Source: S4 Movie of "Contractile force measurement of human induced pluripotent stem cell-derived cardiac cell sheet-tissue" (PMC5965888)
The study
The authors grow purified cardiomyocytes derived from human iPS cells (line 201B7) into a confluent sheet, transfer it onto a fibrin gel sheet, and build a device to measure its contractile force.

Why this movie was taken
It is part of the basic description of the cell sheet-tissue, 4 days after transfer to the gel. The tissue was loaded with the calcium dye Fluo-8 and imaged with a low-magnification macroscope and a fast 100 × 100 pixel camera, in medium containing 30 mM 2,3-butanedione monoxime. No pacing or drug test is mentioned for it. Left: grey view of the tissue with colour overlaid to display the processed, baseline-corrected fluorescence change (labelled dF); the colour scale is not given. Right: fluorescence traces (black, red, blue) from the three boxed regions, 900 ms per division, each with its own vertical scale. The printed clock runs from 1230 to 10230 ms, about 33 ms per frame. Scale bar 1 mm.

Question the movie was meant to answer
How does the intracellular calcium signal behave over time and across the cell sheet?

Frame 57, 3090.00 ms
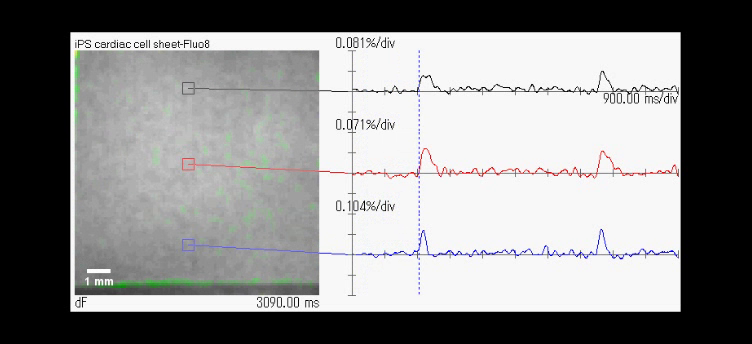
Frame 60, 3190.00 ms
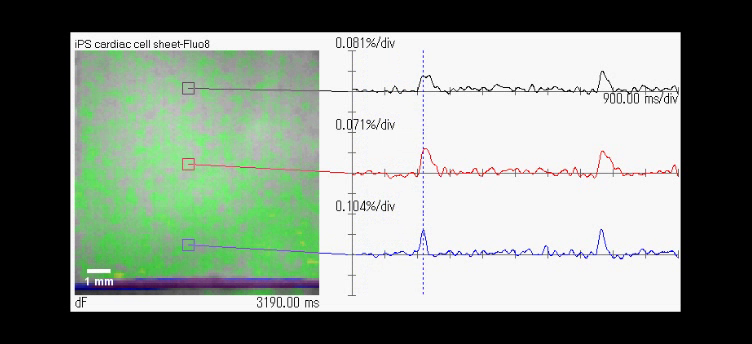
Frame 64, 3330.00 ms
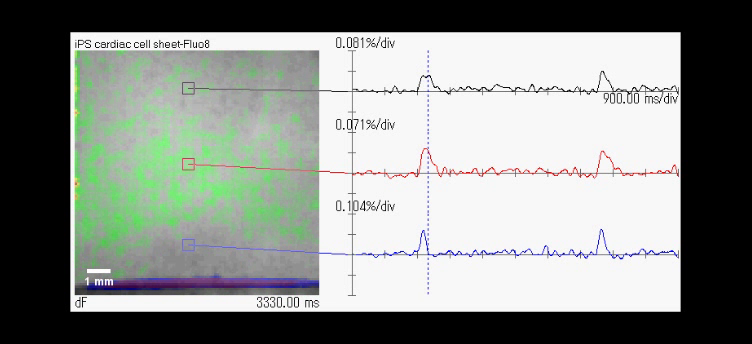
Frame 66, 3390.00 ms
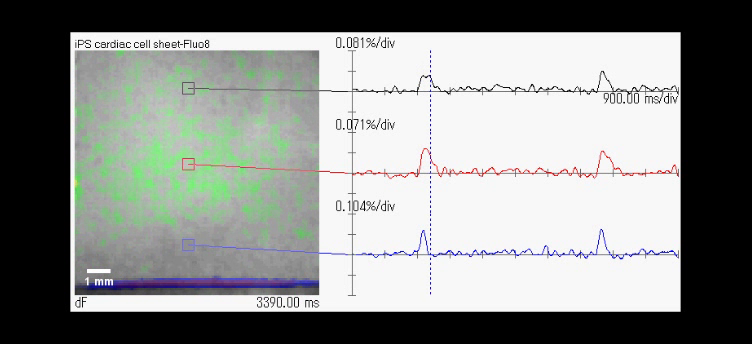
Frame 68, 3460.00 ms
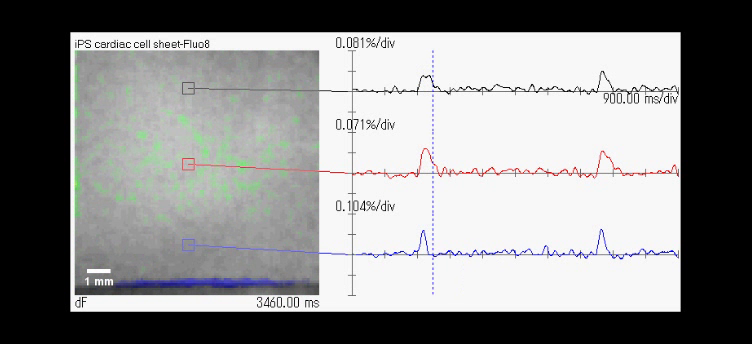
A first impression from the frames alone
Lower tissue ends its calcium transient early in both beats. Frames: all three regions rise almost together, but the lower tissue nearly clears by 3330 ms and 8270-8330 ms while the centre keeps signal. The lower trace is a narrow spike and the middle one a broad hump. Knowledge: earlier repolarization or faster SERCA and sodium-calcium exchange shortens transients, and regional differences in duration matter for reentry. Inference: this could be a true gradient in action potential duration or calcium clearance, perhaps related to the edge, load or sheet thickness. The main rival is movement. The lower tissue lies on a brightness gradient beside an edge that changes with each beat, and because the signal is only about 0.1%, a very small inward shift could cancel the tail.

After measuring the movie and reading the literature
Lower sheet's calcium signal ends early, cause unresolved
In both of two recorded beats of one lab-grown human heart-cell sheet, the calcium-dye signal near the lower edge ends about 150-200 ms before that in the centre, but the sheet still moves and the signal is only about 0.1%, so the movie cannot tell faster calcium clearance from an optical effect of contraction.

The tests that would decide the cause (ratiometric dye, voltage, full stillness, rotating the sheet) cannot be run on this movie, and several of my own tests weakened the movement explanation I first preferred.

The observation itself holds in 2 of 2 beats of one tissue. Near the lower border the dye signal rises within about one frame of the centre but ends early: half-height width 169 and 172 ms against 306 and 339 ms. The overlay agrees, with lower rows at 0% green by frame 64 while the centre is at 75%. The difference survives when each area is measured against its own maximum, so the colour threshold is not the reason, although it does shorten the dim top and right of the field.

Contraction is the obvious suspect. The border below the box darkens strongly in each beat, with an opposite strip beneath, and ripples at 5 Hz between beats, so BDM did not make the preparation still. In the authors' macroscopic movie of another tissue, without calcium dye, the free edge bows inward in 5 of 5 beats, and brightness 70 px inside it stays 1.0-1.5% low in the later part of the beat. The signal here is about 0.1%.

But the details do not fit a simple sideways shift. Such a shift should speckle the lower zone with bright and dark points, because the grey texture is steeper than the smooth slope; none was seen, although a synthetic shift of 0.05 camera pixel is detected easily (assumes the texture belongs to the tissue). The link between mid-span bowing and early ending changes sign between beats once amplitude is allowed for. The tail is lost 160-190 ms after the border band saturates. In the other movie the brightness rises, not falls, closest to the edge, and the upper edge shows no late fall at 70 px. What remains is a smoother optical effect of contraction: thickening, tilt or focus. I put that at about 50%, a true regional difference in calcium clearance or action potential at about 25%, and processing, shift alone, uneven loading and display at the rest. The artefact label reflects this balance; it is not proven.

The paper says only that the transients are synchronous across the sheet. The near-simultaneous rise agrees; durations are not discussed. The nearest paper opened, PMC6224482, shows that uncorrected motion broadens apparent durations in hearts. Left as new, if real, would be a shorter transient toward one border of one sheet. The movie supports synchronous activation; it should not be read as a map of transient duration.

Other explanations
A. True shorter calcium transient near this border (action potential, SERCA or exchanger, edge mechanics): about 25%, raised after the texture test. For: 2 of 2 beats, near-simultaneous onset, full early amplitude, smooth gradient, no motion speckle. Against: no voltage, single-wavelength dye, moving border, 1 edge of 1 tissue.
B. In-plane translation alone: about 5%. For: border band. Against: checks (texture), timing.
C. Baseline correction or filtering in BV_Ana: about 10%. For: Methods name it, traces sit flat on zero, dF unusually small. Against: all regions presumably processed alike (inference). Raw data not available.
D. Display threshold alone: under 3%. Adds to the top and right, cannot narrow the lower trace.
E. Uneven dye, light or out-of-focus background: about 5%; should change amplitude more than duration.
F. Movement prolongs the CENTRE signal: not excluded, counted within the leading explanation. Its duration rises with border-band duration after allowing for amplitude (+0.49, +0.70).

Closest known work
Nearest, opened: PMC6224482 (passages). Untracked optical maps of contracting hearts give broad, unreliable action potential durations; stabilisation narrows them; artefact depends on signal relative to local image contrast. Same: motion distorts apparent duration. Differs: whole hearts, voltage dye, in-plane tracking.
PMC10952556 (passages opened): with small dF/F even minimal contraction severely distorts signals and spoils repolarisation analysis; BDM is non-specific, needs high concentrations and has electrophysiological effects.
PMC10487143 (passages opened): hiPSC-cardiomyocyte monolayers, contraction distorts durations, blebbistatin used.
PMC7080659 (passages opened): human stem-cell ventricular sheets, MiCAM and BVAna under blebbistatin; no edge gradient in the passages read.
PMC7264405, PMC10187631, PMC10143097: title/abstract only.
Left as new, if real: a shorter calcium transient toward one border of a sheet on soft gel; not found in the searches made.

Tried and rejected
Simple in-plane shift of the border: first favoured, now disfavoured by the texture test with a synthetic positive control.
Mid-span correspondence between border band and early clearing: not kept; fails after allowing for amplitude.
Border colour thickness against duration: inconsistent.
Local smooth gradient as predictor: lower rows (0.17-0.25% per camera pixel) are no steeper than mid rows (0.2-0.6%).
5 Hz power in the lower trace: present (29 times median) but below slower components and also in the upper trace, inconclusive.
Border shift from grey values: not attempted, overlay hides it.

